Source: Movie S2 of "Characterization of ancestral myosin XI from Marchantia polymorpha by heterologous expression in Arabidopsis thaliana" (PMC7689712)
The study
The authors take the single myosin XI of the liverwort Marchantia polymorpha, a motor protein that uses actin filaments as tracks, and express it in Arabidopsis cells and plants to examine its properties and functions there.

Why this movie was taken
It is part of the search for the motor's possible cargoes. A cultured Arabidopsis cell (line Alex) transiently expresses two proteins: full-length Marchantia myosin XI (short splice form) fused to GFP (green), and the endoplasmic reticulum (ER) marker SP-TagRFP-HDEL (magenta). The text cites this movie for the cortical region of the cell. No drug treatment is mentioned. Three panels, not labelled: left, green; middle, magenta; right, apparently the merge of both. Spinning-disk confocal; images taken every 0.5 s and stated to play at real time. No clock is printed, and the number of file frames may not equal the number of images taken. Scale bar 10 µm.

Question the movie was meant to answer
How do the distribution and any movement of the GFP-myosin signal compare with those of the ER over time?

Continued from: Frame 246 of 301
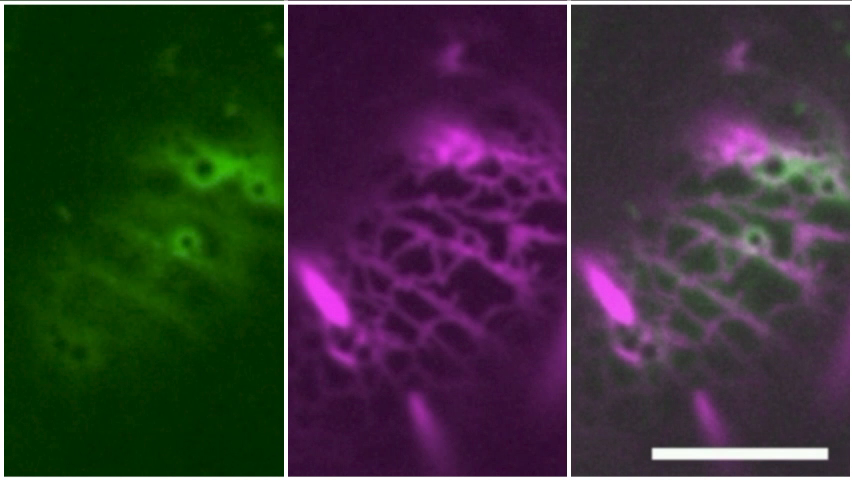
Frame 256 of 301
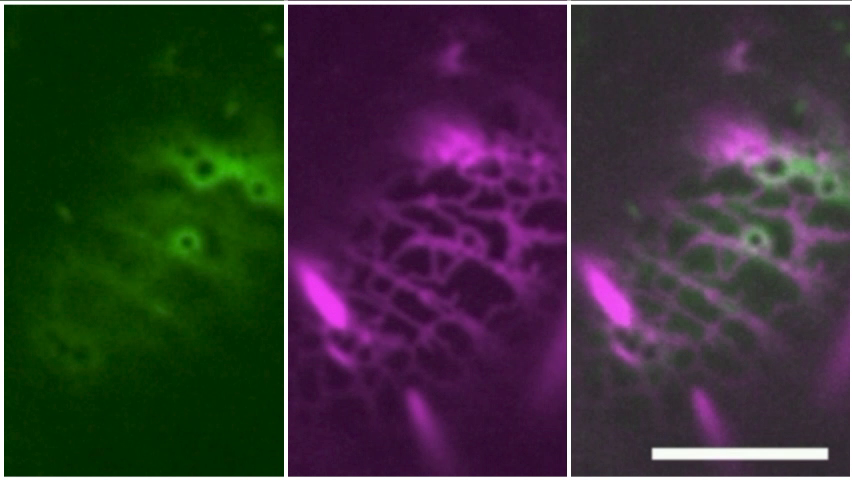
The cortical ER loses some of its tension along the diagonal axis, in one abrupt change that is probably a single 0.5 s step. The upper edge of the largest polygon bows into an arch and its lower border becomes more jagged, as expected if pulling eases, although several lower strands stay aligned. The short spur there persists but bends, so it behaves like a flexible tubule that has not found a partner to join. The ER wedge at the far end of the upper track spreads into a branched junction, perhaps as membrane flows into neighbouring tubules.

GFP-myosin again does not copy these changes. A small spot appears on the faint line along the lower strands; it could be cargo-bound motor on the track, but one step shows no travel. The central organelle stays put with a brighter, more even rim while its ER loop becomes clearer. Here the two strengthen together, so motor on the adjoining ER cannot be excluded, though their earlier independence still favours the organelle surface or surrounding cytosol.

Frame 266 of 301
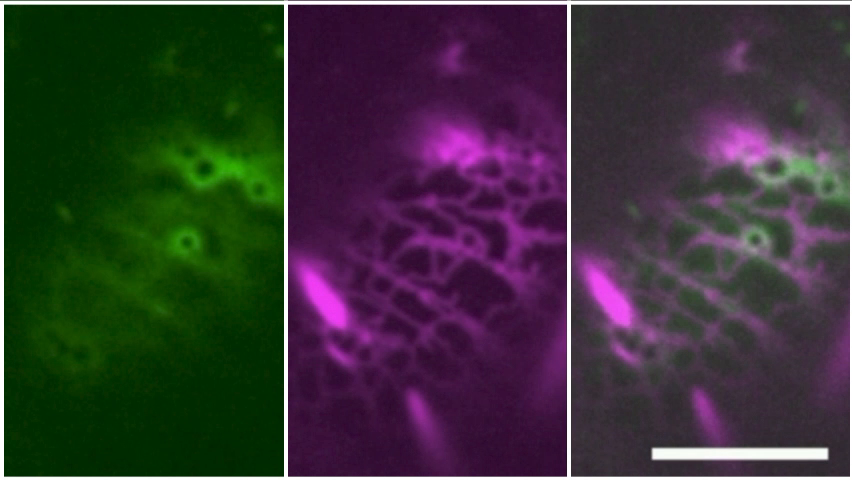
The cell shows no new step here: the ER mesh, the GFP-myosin lines and rims, and the organelles keep the same shape and position. This is most likely one acquired image repeated in the file, so it does not show that streaming paused or the ER came to rest. The small GFP-myosin spot on the lower strands therefore still has no measured travel, and its identity as cargo-bound motor remains a guess.

The static pattern adds one point about where the motor resides. GFP-myosin haze is present inside ER polygons but is mostly weaker there than along the tubules that border them, clearly so in the largest polygon. Much of the motor in this region may still be free in the cytosol or on small unlabelled structures, but the haze is not independent of the ER: either some motor sits on or near the tubules, or cytosol is simply thicker around them. In Arabidopsis leaf cells, myosin XI-K overlaps only a motile part of the ER and leaves most of it free (PMC3432474), so a limited association would not be unusual.

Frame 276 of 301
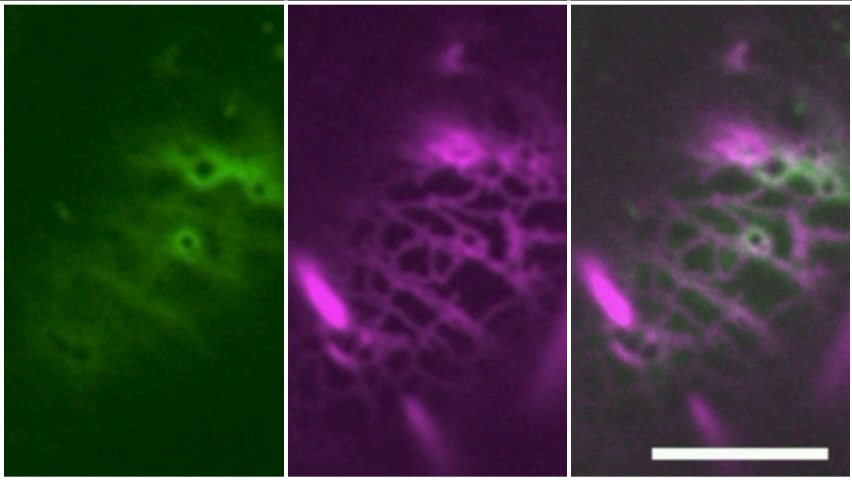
The cortical ER is pulled into alignment once more along the diagonal axis, in one abrupt 0.5 s step. The arched upper edge of the largest polygon straightens, and tubules along its lower border gather into a thicker strand. The small GFP-myosin spot there gives way to a faint line roughly parallel to that strand. The spot may have run along the track or dispersed; no path connects the two, so it still cannot be called moving cargo.

Away from this axis the mesh relaxes: the thick ER strand leading to the central organelle thins as rounder polygons open beside it, and a small gap opens in the dense ER mass. Pulling thus seems confined to particular tracks. The short spur persists, still without a visible partner.

The central organelle stays put. Its ER loop thickens on one side, but its slightly uneven GFP rim hardly changes and is brightest partly elsewhere, so the rim does not follow the adjoining ER in this step.

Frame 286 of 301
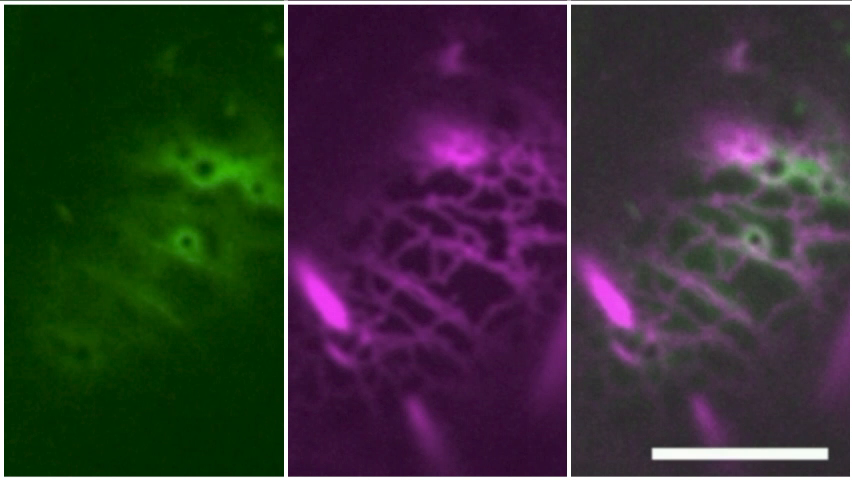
The cortical ER is pulled further along the diagonal axis, again in one abrupt 0.5 s step. The thick lower strand and its ladder of cross-tubules become longer, straighter, roughly parallel strands with fewer clear cross-links, as if tubules had slid or been drawn along a common track. The GFP-myosin line beside them persists and becomes slightly broader, consistent with motor or motor-rich cytoplasm on an actin bundle, though actin is unlabelled.

Elsewhere the ER opens rather than tightens. The broad strand beyond the central organelle thins into irregular branches, and blurred patches in the motor-rich dense region resolve into small mesh. The spur in the largest polygon becomes fainter, so it may be retracting or leaving focus.

The ER loop around the central organelle thins, yet its GFP rim keeps its brightness. ER and rim again vary separately, which favours the organelle surface or nearby cytosol over motor on the wrapping ER.

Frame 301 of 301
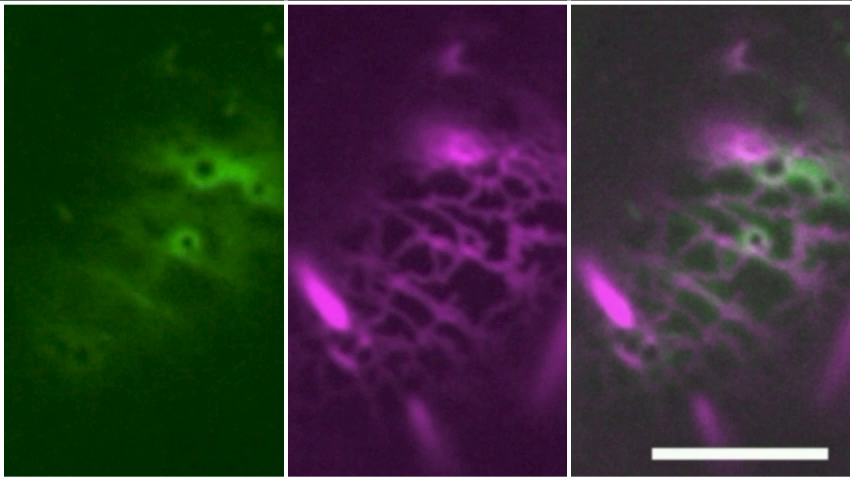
The cortical ER slackens along the diagonal track in one abrupt 0.5 s step. The long parallel strands near the large ER body give way to wavier tubules with clear cross-links and rounder polygons, as expected if pulling eases. The GFP-myosin line there shortens to a compact, well-defined trace without losing brightness, so ER tension changes here without a matching loss of motor signal, and nothing shows that the Marchantia motor did the pulling. A small stub still marks the lower border of the largest polygon.

Around the stationary central organelle, the ER gathers into brighter patches while the GFP rim stays equally bright.

Across the movie, GFP-myosin shares some tracks with the ER and faintly follows its mesh, dipping inside most polygons. It lies mainly in haze, transient streaks and spots, lines and organelle rims. The ER is therefore a possible partial cargo rather than a demonstrated one, since thicker cytosol around tubules would look similar. Over the same time the haze elsewhere fell by about half, as bleaching would cause, yet the rim and cytoplasm at the central organelle kept their brightness. Motor-rich cytoplasm gathering there or a slight tilt in focus could explain this. Whether the rims are attached motor or surrounding cytosol remains unresolved.

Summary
The cortical ER of this Arabidopsis cell is a tubular network that is continually pulled, joined and relaxed, probably by myosin on unlabelled actin bundles. The 301 file frames hold 21 different images, so at 0.5 s each the movie covers 10 s. GFP-myosin formed a haze that faintly follows the ER mesh, organelle rims and transient lines. A streak advanced at about 4 µm/s over the first 1.5 s (frames 1–46). At 2 s (frame 66), a tubule came to span an ER polygon, dividing it. An organelle pair, matched between images, moved in jumps of 1.5–1.7 µm, about 3–3.5 µm/s, between 3.5 and 5 s, and was gone by 5.5 s (frames 106–166). From 6.5 s (frames 206–301), the ER repeatedly aligned along one diagonal axis and slackened, while a GFP-myosin line there strengthened and weakened without quite vanishing. Meanwhile the central GFP-rimmed organelle stayed put. Both signals faded steadily, to roughly half in most places, so bleaching and loss of display saturation account for much of the apparent opening of the dense ER mass and limit comparison of early and late brightness.

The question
The movie answers this partly. The distributions overlap weakly but are not the same. Fine GFP-myosin and ER patterns correlate in register in every image (r about 0.5, against about zero when one is displaced), and the haze dips inside more than four in five ER polygons. Yet the contrast is low, and GFP-myosin is strongest beside the dense mass and around organelles, and is not enriched on the large presumed ER body. Movement is only partly shared. Step-to-step changes of the two signals are weakly related (average r about 0.1); lines of GFP-myosin and ER strands sometimes align (86, 216, 246) and both gather at a junction by the central organelle (226), but a moving GFP-rimmed pair left the ER behind (126–166) and the rims vary separately from their ER loops. A partial ER association, as reported for myosin XI-K in Arabidopsis leaves (PMC3432474), is therefore compatible with the movie, but cytosol lying thicker around tubules would look similar. Coarse time sampling, one cell and no cytosolic control leave cargo identity and cause unresolved.

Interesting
First, the central organelle keeps a GFP-myosin rim while its ER loop varies (frames 86–301), and rim and nearby cytoplasm stay nearly constant in brightness while GFP elsewhere falls by about half. It could be a tethered cargo gathering motor, or merely lie in cytoplasm that thickens or comes into focus. I am moderately sure that the rim is not simply ER, but unsure of attachment. Free GFP, tail-deleted myosin, organelle markers and local photobleaching would test this.

Second, GFP-myosin and ER strands repeatedly line up on the same axis (86, 206–286), the axis along which the first streak ran. This suggests a lasting actin bundle used unevenly; I am fairly confident of the shared axis but not of actin. Imaging Lifeact at faster rates, with latrunculin B and a motor-dead mutant, would test it.

Third, the large presumed ER body shows no GFP-myosin enrichment and shifts by only about 1 µm while turning slightly, as nearby tubules rearrange (1–301). In Arabidopsis roots, ER bodies likewise scarcely overlap with myosin XI-K (PMC3432474). They may recruit little motor or be anchored; confidence is low. An ER-body marker such as PYK10, with longer tracking in wild-type and myosin XI mutant cells, would help.

